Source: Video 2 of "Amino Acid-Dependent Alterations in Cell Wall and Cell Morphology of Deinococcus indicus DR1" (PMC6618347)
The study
The authors grow D. indicus DR1, a red-pigmented, Gram-negative, rod-shaped bacterium isolated from a wetland in India, in media of different composition. They examine cell shape, cell division and separation, and the cell wall.

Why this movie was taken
It is a medium-switch experiment. Cells grown overnight in nutrient broth (a nutrient-rich medium) were washed twice, moved to PYE (a nutrient-poor medium) and filmed on a PYE pad. Single panel, differential interference contrast (DIC), with no fluorescent marker; grey levels show cell outlines and relief, not a specific molecule. The general time-lapse method used 1% agarose, a 100x oil objective and 30°C. The caption gives 6 h of observation; the file has 23 frames, the interval is not stated and no clock is visible in the shown frames. Scale bar 2 µm.

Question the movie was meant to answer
After transfer from nutrient broth to PYE, how do the cells grow and divide, and what shape and arrangement do they and their daughters have over time?

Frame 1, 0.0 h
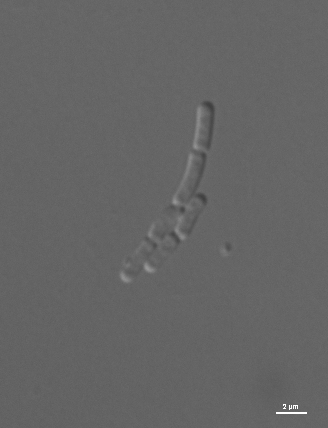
Six Deinococcus indicus rods lie in two short files, four end to end and two alongside, probably sisters that divided without moving apart. Each is about 2.5–3.5 µm long and 1 µm wide. A rod of this kind elongates by inserting new peptidoglycan into its wall while turgor stretches it. In rod-shaped bacteria generally, an FtsZ ring then directs a septum across the cell, and wall hydrolases split that septum to free the daughters. Cell length reflects the balance between elongation and septation, while chaining reflects how far splitting lags behind septation, and nutrients can shift both.

The experiment moves cells built in rich nutrient broth onto nutrient-poor PYE, asking whether new growth keeps the old shape and arrangement. This frame therefore mostly shows the inherited state. Clear notches mark the junctions between neighbours, so cell bodies are distinct and no long unbroken chain is present, but DIC cannot tell whether shared wall or envelope still joins them. The gentle curve of the four-cell file would fit linked cells.

The two rods at one end of that file have sharp flanks, whereas its other two and one of the flanking pair look flat and mottled. The mottled rods lie along the DIC shear direction, which flattens their flanks and leaves only the poles in strong relief, so this texture is probably orientation rather than damage; whether they grow will tell.

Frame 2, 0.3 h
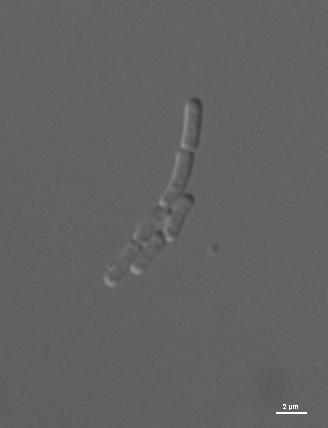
The rods have begun, slowly, to elongate on PYE without dividing or separating. The four-cell file is about 4% longer end to end, the area covered by the whole group has grown about 5%, and width looks unchanged. This is close to the measuring limit, but it would fit new peptidoglycan being added along existing rods, perhaps slowly because cells from overnight culture are still adjusting their metabolism to poorer medium. All six keep their neighbours as the group shifts as a whole, so growth has not yet pushed the files apart.

The mottled cells share in the lengthening and keep their orientation and their texture, which weakens the idea that they are damaged. The curved rod has gained a faint dark mark off its middle, without constriction; it could be an early septum, but internal texture could also produce it.

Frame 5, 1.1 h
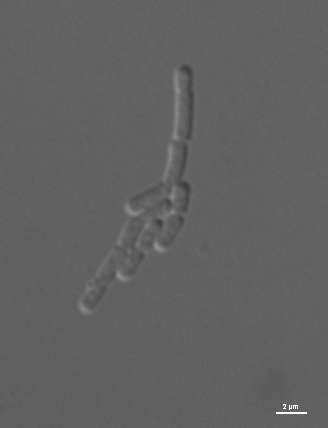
Growth on PYE has sped up, and most of the rods have now reached division. The area covered by the group now grows about 15% per frame interval, a doubling time near 1.3 h. The end cell of the smooth pair lengthened from about 3.3 to 4.9 µm at nearly constant width, and the rod at the far end lengthened similarly. Septation came first in other cells: by 0.8 h the curved rod and both flanking rods had cross-junctions, and the flanking rods now appear as pairs of daughters about 2.1–2.8 µm long, so septation has caught up with elongation there. The long end cell shows just a shallow narrowing about a third of the way along, perhaps an early septum.

The curved rod divided near its earlier dark mark, though its nearly equal daughters leave that link uncertain. Its inner daughter hinged outward, and its old pole slid past the neighbour it once met end to end, so that inherited junction was not a firm bond. Probably, crowded cells elongating against one another buckled the file. The mottled middle cell grew and now bends near its middle, possibly dividing, which argues against damage.

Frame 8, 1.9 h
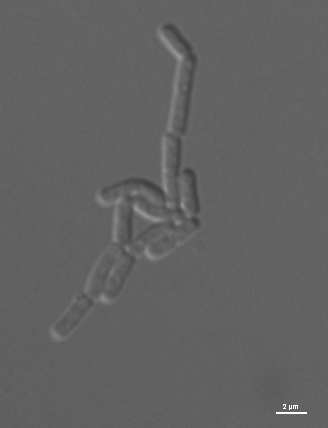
All six founders have now divided, giving about twelve rods, so septation continues on PYE, but daughters still abut one another instead of dispersing. The end cell's shallow narrowing was a real septum, and an off-centre one: its daughters are about 2.6 and 5.0 µm long, so division-site placement was loose in this cell. Together they grew from about 4.8 to 7.6 µm, somewhat faster than before.

Junctions act more like hinges than rigid links. The terminal daughter tilted only slightly at first, then swung sharply aside late in the interval while its base stayed in contact. With no neighbour beyond it, uneven splitting of the shared wall or envelope, or buckling against pad friction, could explain this.

The mottled middle cell also divided, its daughters splaying apart beside an open gap. The curved rod's inner daughter, now nearly 5 µm long, is bowed, probably by pressure from growing neighbours. Several undivided rods now exceed the founders' length, so elongation is again outrunning septation in them.

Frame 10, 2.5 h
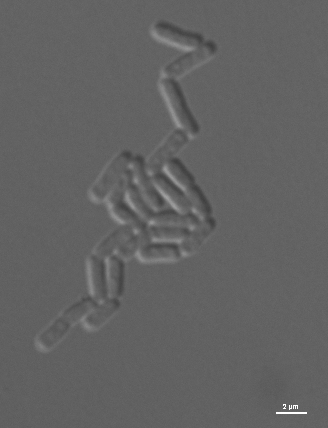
Septation has now caught up with elongation: nearly every rod divided, taking about twelve cells to more than twenty, and most daughters are back to roughly 2.5–4 µm with little change in width. The three-rod outer file became five rods, its summed length growing about 40%, which would double in a little over an hour. PYE is therefore supporting brisk growth, and the lengthening noted earlier was mostly a pre-division phase.

That file's end-to-end span barely changed, so the added length folded into a zigzag, bending moderately at first and more sharply later. Elongation against pad friction probably buckled it at the new septa, the weakest points. Lasting contact at the corners suggests daughters stay hinged by incompletely split wall or envelope, or merely adhere; DIC cannot separate these.

Both bowed rods divided near their bends, leaving straighter daughters, so their curvature was probably imposed by crowding. Dividing cells also filled the central gap, packing side by side instead of dispersing.

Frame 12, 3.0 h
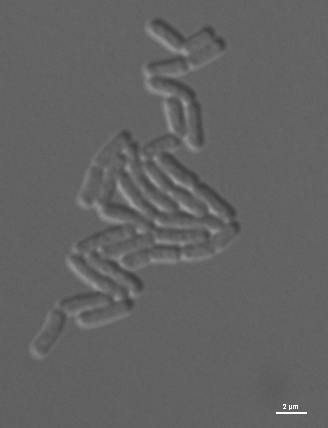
The cells are converting fast elongation on PYE into a folded, side-by-side packing. All four rods of the free zigzag arm divided, giving eight daughters of about 2.3–3.3 µm. Their summed length grew roughly 45%, a doubling time near one hour, at little-changed width. The arm's end-to-end span nevertheless shrank slightly. At its tip, two neighbours jackknifed at adjoining poles until their daughters lay flank to flank, which fits a persistent hinge.

The arm's innermost rod behaved differently: its outer daughter lost end-to-end contact and slid along its neighbour's flank. Lasting links therefore cannot hold at every junction; probably envelope splitting had finished there, or only weak adhesion remained.

Division was not synchronous. The five rods of the opposite arm lengthened without clear division while folding further, whereas several central cells divided, bringing the group to about thirty-five. The central rods now lie in near-parallel rows, probably aligned by mutual pushing under the pad, though sideways adhesion could contribute.

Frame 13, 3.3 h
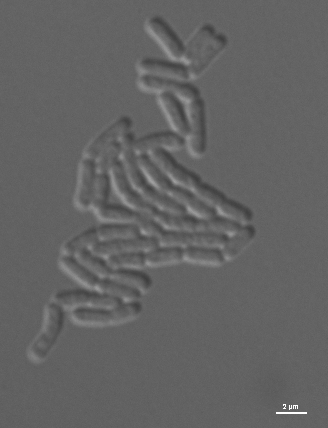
Division has now shifted to the arm that lagged. Its two side-by-side rods each split, leaving daughters about 2.5–3 µm long, while the next two rods grew from roughly 3.6 to 4.4 µm. That pace still fits a doubling time near one hour, so growth on PYE has not visibly slowed. The free zigzag arm, which divided last interval, is now only elongating, which fits neighbouring lineages cycling out of step.

In that free arm, two rods meeting at a corner folded almost shut until they lay flank to flank. This again favours a persistent hinge, probably closed by elongation and perhaps held by sideways adhesion. The newly divided rods of the opposite arm remain nearly end to end, perhaps because packed neighbours leave little room to swing.

Several central rods also divided, and their rows pushed about 1 µm outward. The opposite arm's terminal rod has bent near its middle, possibly at a forming septum, although no cross-junction is clear.

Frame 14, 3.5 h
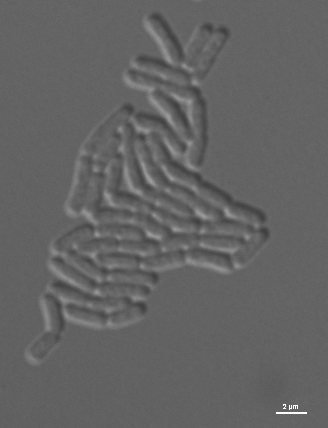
Division has now reached every rod of the lagging arm. Its terminal rod split where it had bent, showing that the bend marked a forming septum; its daughters, each about 2.7 µm long, meet at a sharper angle but still touch. The two rods behind it have divided too. Two younger daughters in the lagging arm swung into line with the central rows, so crowding there did not prevent hinging, only delayed it.

The free arm is mostly still elongating. Its rods lengthened about 15–30% at similar width, and the longest, now near 5 µm, is bowing. The exception is its innermost rod, which lay bowed across the head of the central rows: it grew from about 3.8 to 4.3 µm, turned toward the rows' alignment, and now has a corner near its middle, probably a septum with two daughters. Septa again seem to be the weak points where accumulated bending is released.

This fits the roughly one-hour doubling time, with no sign that PYE is limiting growth. Several central rods also split, and continued elongation pushed the central edge outward by another 1 µm, so packing tightened while the folded files persisted.

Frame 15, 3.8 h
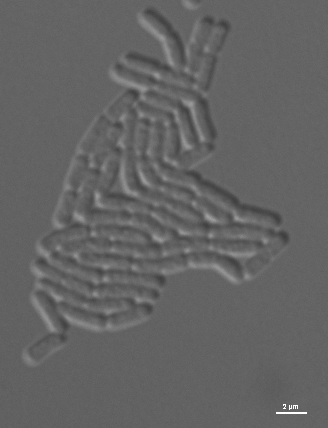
Septation has now swept through the free arm: at least seven of its eight rods divided, mostly into daughters of 2–3 µm. The longest rod became two daughters that folded to an acute corner, the outer one swinging against the central rows and closing much of the gap; that daughter turned flat as it rotated onto the DIC shear direction, so loss of relief here means orientation, not damage. Both bent inner rods also split and now meet at corners, so loaded septa again act as hinges. By contrast, the arm's flank-to-flank rods divided nearly straight, probably because neighbours braced them.

Rods along the outer flank and in the central fan divided too, staying in files. The opposite arm is now the one elongating without clear division: its terminal rod grew from about 2.5 to 3 µm, so the two arms remain out of step, without visible slowing on PYE.

A rounded pole has also entered the field just beyond the free arm's tip. The whole arm lay inside the field until now, so this cell must belong to a separate group of bacteria growing nearby.

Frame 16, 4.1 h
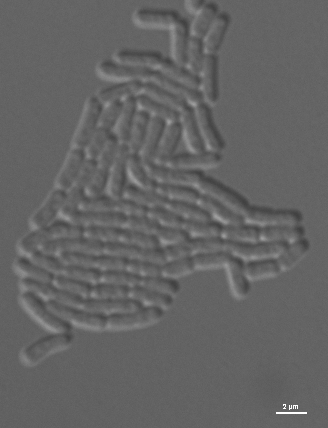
Septation is now most active in the central rows. Two neighbouring rods of about 3.6 µm, for example, have become four cells of roughly 2–2.5 µm. Both flanks of the group moved outward by about 1 µm, so growth on PYE continues at little-changed width.

At the tip of the central rows, a bent rod now appears as two daughters, with the outer one swung to nearly a right angle. Its old pole left end-to-end contact and its neighbour now abuts its flank, so the new junction hinged while the older one slipped. That neighbour divided as well, and its daughters still touch at a corner.

Elsewhere, the end rod of the outer flank file swung round to cap the inner rows, and the inner gap nearly closed, probably under pressure from elongating neighbours. In the free arm, an outer pair folded to about 90°, and the arm's tip now touches the cell that entered from outside. From here the packing at that tip may include pressure from a second group, not only from these founders' descendants. The opposite arm's last two rods lengthened about 10–15% without dividing. Lineages thus remain out of step, and daughters stay packed despite occasional loss of pole contact.

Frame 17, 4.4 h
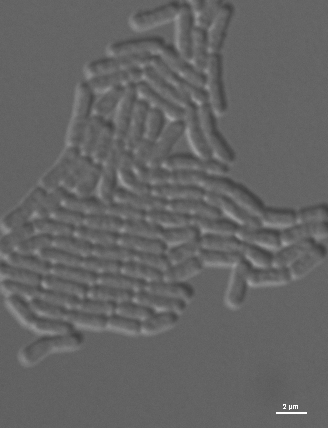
Elongation and septation on PYE remain brisk, and division is now strongest at the lower edge and in the lateral arm. The edge file's two rods of about 3.6–3.8 µm have become four cells of roughly 2.3–2.7 µm, still end to end along the rows. The long rod beside them now looks like two cells meeting at a corner, and the protruding rod lengthened from about 3.5 to 4.4 µm and bent near its middle. That may be another loaded septum, but it could still be one cell.

In the lateral arm, a rod of about 4 µm divided and its daughters tilted apart, while the hanging cell elongated from about 2.1 to 2.7 µm without dividing and swung about 35° with its base in contact, as hinging predicts. In the upward arm, both members of a right-angled pair grew roughly 20–25% and folded to an acute corner, consistent with a doubling time near one hour.

Growth pushed the flanks outward by at least 1 µm, now to the field's limits. A triangular gap widened in the fan, so packing loosens where neighbouring files diverge.

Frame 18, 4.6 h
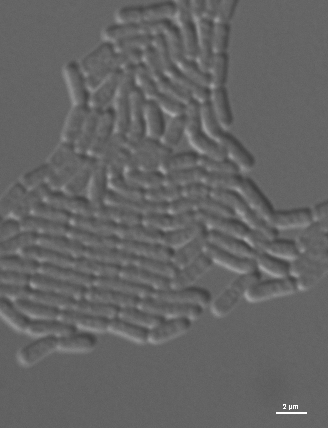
The protruding rod at the lower edge has finished septation at its bend, and its two daughters (about 2.5–2.9 µm) now meet at a clear notch, so that bend was indeed a forming septum. Division also swept the upper flank. The outer rod of about 4 µm split, and its upper daughter tilted outward while keeping pole contact. The opposite file's rod of similar length divided nearly straight. The rod projecting at the top also divided as it swung round to lie alongside the colony edge.

The lower edge file, which divided last interval, only elongated, by roughly 20%, so growth on PYE still fits a doubling time near one hour.

The lateral arm's innermost rods lengthened and turned obliquely, and the hanging cell swung another 30° or so with its base in contact, probably through combined pushing and hinging. Beside them an open wedge appeared, while elongating fan cells narrowed the triangular gap. Packing is therefore loosening where files rotate apart and tightening where they converge.

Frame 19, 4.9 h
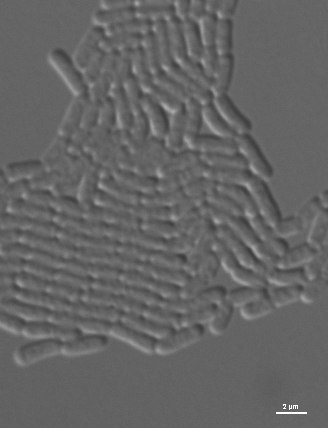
Septation is now strongest in the lateral arm. The hanging cell, about 3.7 µm long before, appears to have divided, and its outer daughter has swung against the tips of the central rows, closing off the open wedge. The rod beside it split too, and its daughters meet at a corner. The lower edge is out of phase: its protruding pair and edge file lengthened roughly 15–20% without dividing, so growth on PYE remains steady.

Hinging continues along the upper flank, where the outward-tilted daughter grew from about 2.8 to 3.5 µm and swung further out with its base still touching. The files between the central rows and the lateral arm turned about 20° steeper as a block, probably because elongating neighbours push on both sides.

At the core and beside the row tips, several oblique rods lost their outlines to a finely mottled texture. Crowding may be tipping cells upright or stacking them into a second layer, though orientation to the DIC shear could also contribute.

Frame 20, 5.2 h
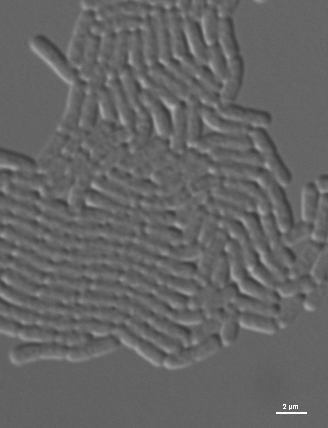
Division has now moved to the edge files, the rods that were lagging. The edge rod nearest the lateral arm, about 3.3 µm long before, is now two daughters of roughly 2 µm, and its neighbour lengthened to about 3.9 µm with a possible new notch. The protruding pair beside them grew about 20% without clear division, as did the outward-tilted upper rod (about 3.5 to 4.1 µm), whose base still touches the colony. Growth on PYE therefore remains steady.

Junctions on the opposite flank behaved differently. One rod swung outward by roughly 35° and its outer pole broke end-to-end contact with the next cell, leaving it jutting free. That next cell now appears divided. Buckling under growth pressure probably finished separating a weakened junction.

Beside the row tips, some mottled oblique rods have regained clear outlines as neighbouring files shifted, so orientation probably explains part of that texture. The core stays mottled, and stacking there remains possible.

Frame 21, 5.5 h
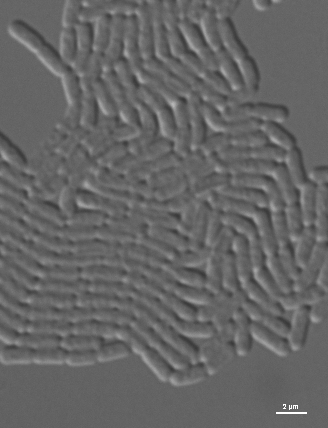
Septation has now reached the outer cells that were only elongating. The protruding lower-edge pair, about 3.5 µm each before, is now four cells of roughly 2 µm, pressed against the edge file in a nearly straight line. The outward-tilted upper rod grew to nearly 5 µm overall and appears as two daughters, and the jutting rod on the opposite flank divided too. Growth on PYE remains steady at little-changed width.

The tilted rod's daughters stay almost collinear in open space, which fits new septa folding mainly when neighbours load them.

Growth also pushed the central row tips about 1 µm farther toward the lateral arm, whose innermost files turned. A flat cell at that arm's edge regained sharp relief as it rotated, while a clear lower-edge rod turned flat as it steepened, so orientation to the DIC shear explains much of the mottling. Several core cells now show rod outlines as well, weakening the case for upright cells there, though overlap remains possible.

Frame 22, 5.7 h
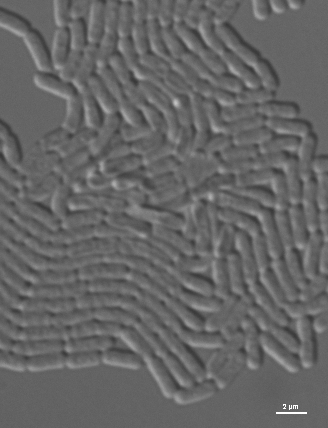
Crowding now seems to be lifting cells out of the single layer at the core, while the central rows buckle in the plane. Several core rods have abruptly gained strong rims and crossing outlines, which fits overlap as growth pressure exceeds what sideways spreading can relieve, although a local height or focus change could contribute. This revives the stacking explanation. The central rows, nearly straight an hour ago, now bend into a wave whose local axis varies by about 45° along the rows, against about 25° in the previous frame. Elongating files confined between the lower edge, the core and the lateral arm probably have too little room to lengthen straight.

Spreading continues too: the row tips and the lateral arm's lower edge moved about 1 µm outward. The lower-edge quartet lengthened roughly 15% without clear division, while its end cell pivoted outward. A free rod on the lateral arm grew from about 2.8 to 3.3 µm and gained a shallow mid-cell notch, probably a septum.

On the upper flank, the tilted daughters now bend by about 35° although no neighbour flanks their junction, so a septum need not be tightly packed to hinge; the outer daughter runs out of the field, so a load on its far pole cannot be excluded. The rod at their base swung outward and its pole slipped past theirs, so that older junction was not a firm link.

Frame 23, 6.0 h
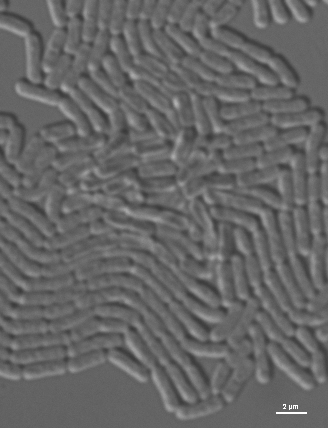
Growth pressure is still spreading the colony, bending its rows and pushing cells over one another. At the core, crossing outlines persist and new strongly rimmed rods appear beside the upper rows. Core contrast has risen about 20% in half an hour while the lower-edge cells stay equally sharp and the upper rows soften slightly, which favours local overlap over a field-wide focus shift. The wave in the central rows has steepened until their local axis varies by about 55°, so elongation there is being folded rather than carried straight to the edge.

At the lateral arm's lower edge, a rod of about 3.2 µm has divided, and its daughters meet at a corner. Its neighbour grew from about 3.5 to 4.1 µm without clear division. Along the lower edge, the end rod of the quartet lengthened by about a quarter and swung outward another 20° or so, its base still in contact. The upper lateral flank advanced roughly 1 µm.

Edge rods show no clear slowing on PYE at six hours; the core cannot be measured once cells overlap. Daughters remain rods at little-changed width, folded into files rather than dispersed. That argues against loss of rod shape or blocked septation, but incomplete envelope splitting and adhesion remain unresolved in DIC.

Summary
Deinococcus indicus elongates by adding wall to a rod of nearly constant width (about 1 µm), then septates. Amidases from this strain relieve chaining in an E. coli amidase mutant (PMC10964502), so such hydrolases probably split the daughters apart. Six founders from nutrient broth, already in short files, grew only about 5% by 0.3 h, probably while adjusting to PYE. Area then doubled in about 1.3 h. The first septa appeared by 0.8 h; the two end founders reached about 4.7–4.9 µm before dividing by 1.4 h. All six had divided by 1.9 h, more than twenty cells were present by 2.5 h and about thirty-five by 3.0 h. From 1.9 to 4.1 h area doubled about every 1.1 h, with lineages out of step. Later, with the colony past the field's edges, only edge rods could be followed; they showed no clear slowing by 6.0 h.

Daughters rarely dispersed. Elongation against neighbours and the pad probably buckled the files at their septa, producing zigzags (2.5 h) that folded into side-by-side rows (3.0–3.8 h). Many junctions hinged while still touching; others slipped apart. A cell from outside the field met the free arm at 4.1 h. From 5.5 to 6.0 h the central rows bent into a wave, and crossing outlines at the core suggest that crowding pushed cells over one another.

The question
The movie answers partly. Growth and shape are clear: after transfer the cells elongate, septate repeatedly and produce rods mostly 2–4 µm long at little-changed width (0.0, 2.5, 3.8 and 6.0 h). They do not become filaments or spheres. Arrangement is clear only as contact: daughters form folded files and parallel rows, with distinct notches between bodies.

Junctions that slipped at 1.1, 3.0, 4.1 and 5.2 h show that at least some cells separate fully, including at one inherited junction. DIC cannot show whether touching cells share envelope, and the pad limits dispersal. The founders were already short, notched rods, so the break-up of a long chain is not seen. In the companion movie of the reverse switch, rods from PYE on nutrient broth become long, bent files with few free ends; one straight stretch exceeds 7 µm without a visible notch. Area there at first doubled in about 1.7 h, then slowed markedly. That contrast supports a medium effect on division and separation, but it is one field per medium with different starting cells, and neither movie reveals wall changes.

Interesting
Junctions behave in two ways. Newer septa often hinge with contact kept, while some older ones slip. Separation may mature gradually, with the outer envelope splitting last. Alternatively, in E. coli, stronger pad adhesion at old poles makes daughters elongate toward each other and buckle (PMC5856753), which needs no shared envelope. I am moderately confident of the behaviour but not of its cause. A freely diffusing periplasmic reporter bleached across junctions, electron tomography, and laser ablation of one daughter would distinguish shared envelope from adhesion.

One founder divided off-centre: its septum formed about a third of the way along (1.1 h), and its daughters were about 2.6 and 5.0 µm by 1.9 h, after which the longer one split near its middle. Division-site placement may loosen during the medium shift, but this is one cell. Tagged FtsZ with nucleoid and membrane stains, tracked across many first and later divisions, would test this.

The core apparently buckled into overlapping cells by 5.7 h, as its rows bent and the edge still spread. In E. coli colonies under agarose, a second layer also starts near the centre, and mechanical forces alone can explain it (PMC4208374). I am fairly confident of overlap, less so of its cause here. Confocal stacks with a membrane dye, on pads of varied stiffness and adhesion, would show when and where layering begins.

